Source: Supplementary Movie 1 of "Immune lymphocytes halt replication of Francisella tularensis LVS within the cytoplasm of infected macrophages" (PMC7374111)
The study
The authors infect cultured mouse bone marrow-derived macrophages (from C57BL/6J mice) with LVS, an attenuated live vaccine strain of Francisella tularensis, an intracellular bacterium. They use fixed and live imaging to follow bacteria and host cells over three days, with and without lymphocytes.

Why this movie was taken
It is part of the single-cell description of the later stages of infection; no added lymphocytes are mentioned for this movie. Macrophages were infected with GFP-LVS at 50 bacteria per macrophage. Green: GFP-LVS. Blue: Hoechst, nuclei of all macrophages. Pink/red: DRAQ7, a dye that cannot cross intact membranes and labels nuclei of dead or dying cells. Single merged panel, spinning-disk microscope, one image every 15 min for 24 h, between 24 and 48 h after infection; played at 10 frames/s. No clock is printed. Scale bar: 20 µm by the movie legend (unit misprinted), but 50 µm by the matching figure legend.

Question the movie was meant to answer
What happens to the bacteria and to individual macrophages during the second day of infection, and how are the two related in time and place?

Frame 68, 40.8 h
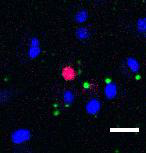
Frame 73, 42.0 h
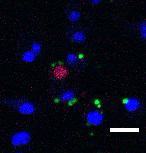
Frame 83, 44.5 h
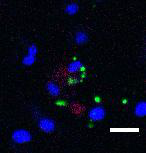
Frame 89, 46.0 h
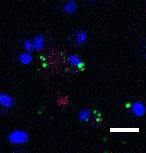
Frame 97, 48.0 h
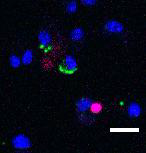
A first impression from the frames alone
A DNA remnant leaves the lower macrophage as that cell contracts and travels about 27 µm with no nucleus beside it. Seen: the DNA patch drifts toward the lower macrophage between 41.0 and 42.5 h, stays almost fixed beside it from 42.5 to 45.8 h, then leaves just as that cell's nucleus shifts and shrinks at 46.0 h. By 47.2 h it lies next to the second corpse's DNA. At 46.5 h, halfway along, the nearest nuclei are about 20 µm away. Inference: two living cells may have been pulling on the same DNA, and the failing one let go. Alternatively, strands too thin to see link the two corpses' DNA and recoil elastically, or a long cell process hauls it. A DNA network that mechanically connects corpses and scavengers is not part of the study's description.

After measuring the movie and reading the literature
Dead-cell DNA clump travels to another corpse
In one event, a clump of dead-cell DNA sat almost still for about three hours and then moved about 34 µm in 1.5 h to the DNA of a second dead cell, with no nucleus close by; what pulled it was not seen.

The cause of this event is untested: membranes are unstained, no DNase was used, images are 15 min apart, and it happens once. The motion itself is real. In a culture of infected macrophages, a DRAQ7-stained DNA patch, probably from the first cell to die, stays beside the lower macrophage from 42.5 to 45.25 h, shifting 2.9 µm net. It then moves 34 µm from 45.75 to 47.25 h and ends against the second corpse's DNA. In 9 of 9 steps it heads toward that DNA. At 46.5 h the nearest nuclei are about 21 and 25 µm away, while reference nuclei and bacterial spots move at most about 6 px. Drift, flow and an accompanying nucleus are therefore poor explanations. The patch fades to small spots at 41-42.25 h, so its origin is likely rather than shown.

Who pulls? An upper-left infected macrophage has bacteria within about 10-12 µm of the patch at 44.5-45 h, when the two DNA masses are 14 µm apart. Its bacteria withdraw upward from 45.5 h, and the second corpse's DNA moves 19 µm with them. The gap stretches from 34 to 47 px and then closes as the patch follows. A red tail toward the second DNA stands above other directions in 4 of 6 transit frames with separated patches, though one may include halo; across the whole gap the signal is at least twice expectation in 2 of 6. This fits towing through a DNA link.

Several measurements speak against it. The tail is missing as the haul begins and present when the patch is parked. The patch is not stretched along the pull at the start. Co-movement is weak at zero lag and stronger only at lags chosen among several. The second DNA stops rising while the patch keeps coming. In movie 2 one fragment moves about 11 µm toward a nucleus from 18 µm away, which suggests that an unseen macrophage process can gather DNA without any link to a corpse. I put towing at 45% and a process at 40%. The lower cell letting go is untested: its nucleus shifts in the same interval, but is small for only one frame.

Corpse-to-corpse transit is seen in 0 of 2 other movies; movie 3 is a weak test. Fig. 3, the supplementary legends and the passages read do not discuss it. Fly macrophages drawing in debris with filopodia are the nearest opened result. What is left as new is one instance in which one corpse's DNA is brought to another's.

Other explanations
1. A macrophage process that no dye shows reels in the DNA directly, with no corpse-to-corpse link (about 40%). For: only nuclei are stained; one nucleus appears to jump 30-50 px between frames (e.g. f85 (43,126), f86 (8,97)), so cells may be long; the movie 2 fragment approaches a nucleus from 18 µm away. The puller could be C or the infected cell at right, whose nucleus is 25 µm away at f91 and about 16 µm away at f97. Against: does not by itself explain the tail, though DNA could be drawn out along a process.
2. The DNA lies inside a long phagocyte whose nucleus is far off (about 8%). Against: nearest nucleus about 21 µm away at mid-path; not excluded without a membrane dye.
3. Flow, stage drift or free debris (about 3%). Against: two nuclei and two GFP spots move at most about 6 px while the remnant moves 50 px; 9 of 9 steps point to the cloud.
4. One patch fades and another appears during the transit (about 4%). Against: one patch per frame on a continuous path, red signal 4.6-7.8 thousand units in f88-97 (the last frames include some cloud).
First reader's tug-of-war, with the lower cell letting go: untested, compatible with the best reading or rival 1. Timing agrees within one frame in 1 event, but the first 9 px excursion (f86-87) came before the nucleus shifted and reversed.

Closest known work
Nearest opened: PMC7262594 (passages): fly macrophages use filopodial phagocytosis to 'reach out and draw in debris'. Same: a cell draws dead-cell debris toward itself from a distance. Differs: apoptotic debris in vivo, no DNA clump joining a second corpse's DNA. Left as new: only that DNA of one corpse is brought to that of another, in 1 event.
PMC8107695 (opened, passages): Salmonella-infected macrophages release DNase-sensitive DNA fibres of about 7-50 µm. Same: fibres of the needed length. Differs: no hauling.
PMC5319838 (opened, passages): DRAQ7 live imaging of macrophages killed by Mtb; growth in dead cells and serial killing of hosts. Differs: no transport of a DNA remnant in the passages found.
PMC4553390 (opened, passages): microglia extend processes, engulf neuronal debris and carry it away. Differs: debris inside the cell.
PMC8298094 (opened, passages): swarm neutrophils release chromatin. Differs: release, not later hauling.
PMC7977263 (opened, passages): synovial macrophages engulf NETs. Differs: uptake only.
PMC7193117 (not opened, abstract only): F. tularensis LVS induces NETs in mouse lung. Differs: neutrophils.
Ten searches of titles and abstracts gave no paper on corpse-to-corpse DNA towing; absence there is weak evidence.

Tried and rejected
Drift and flow: rejected by static neighbours. Nucleus travelling with the DNA: rejected at f91 by position; a long cell is not excluded. Compression as the whole cause of the tail: unlikely, as rotated directions and JPEG-compressed no-bridge images are lower at f90-92; the movie's own codec and the cloud's real texture were not reproduced. Patch elongation as proof of tension: dropped; 6-27 degrees from the cloud direction at f75-81 but 84 and 74 at f88-89. Zero-lag co-movement: weak. Lower-cell shrinkage as trigger: one frame only. Changed on checking: the first version missed the movie 2 fragment that starts 18 µm from a nucleus and gave too narrow a nucleus distance for the other; rival 1 is raised and the towing reading lowered. Not run: a test of which neighbour leads the motion.

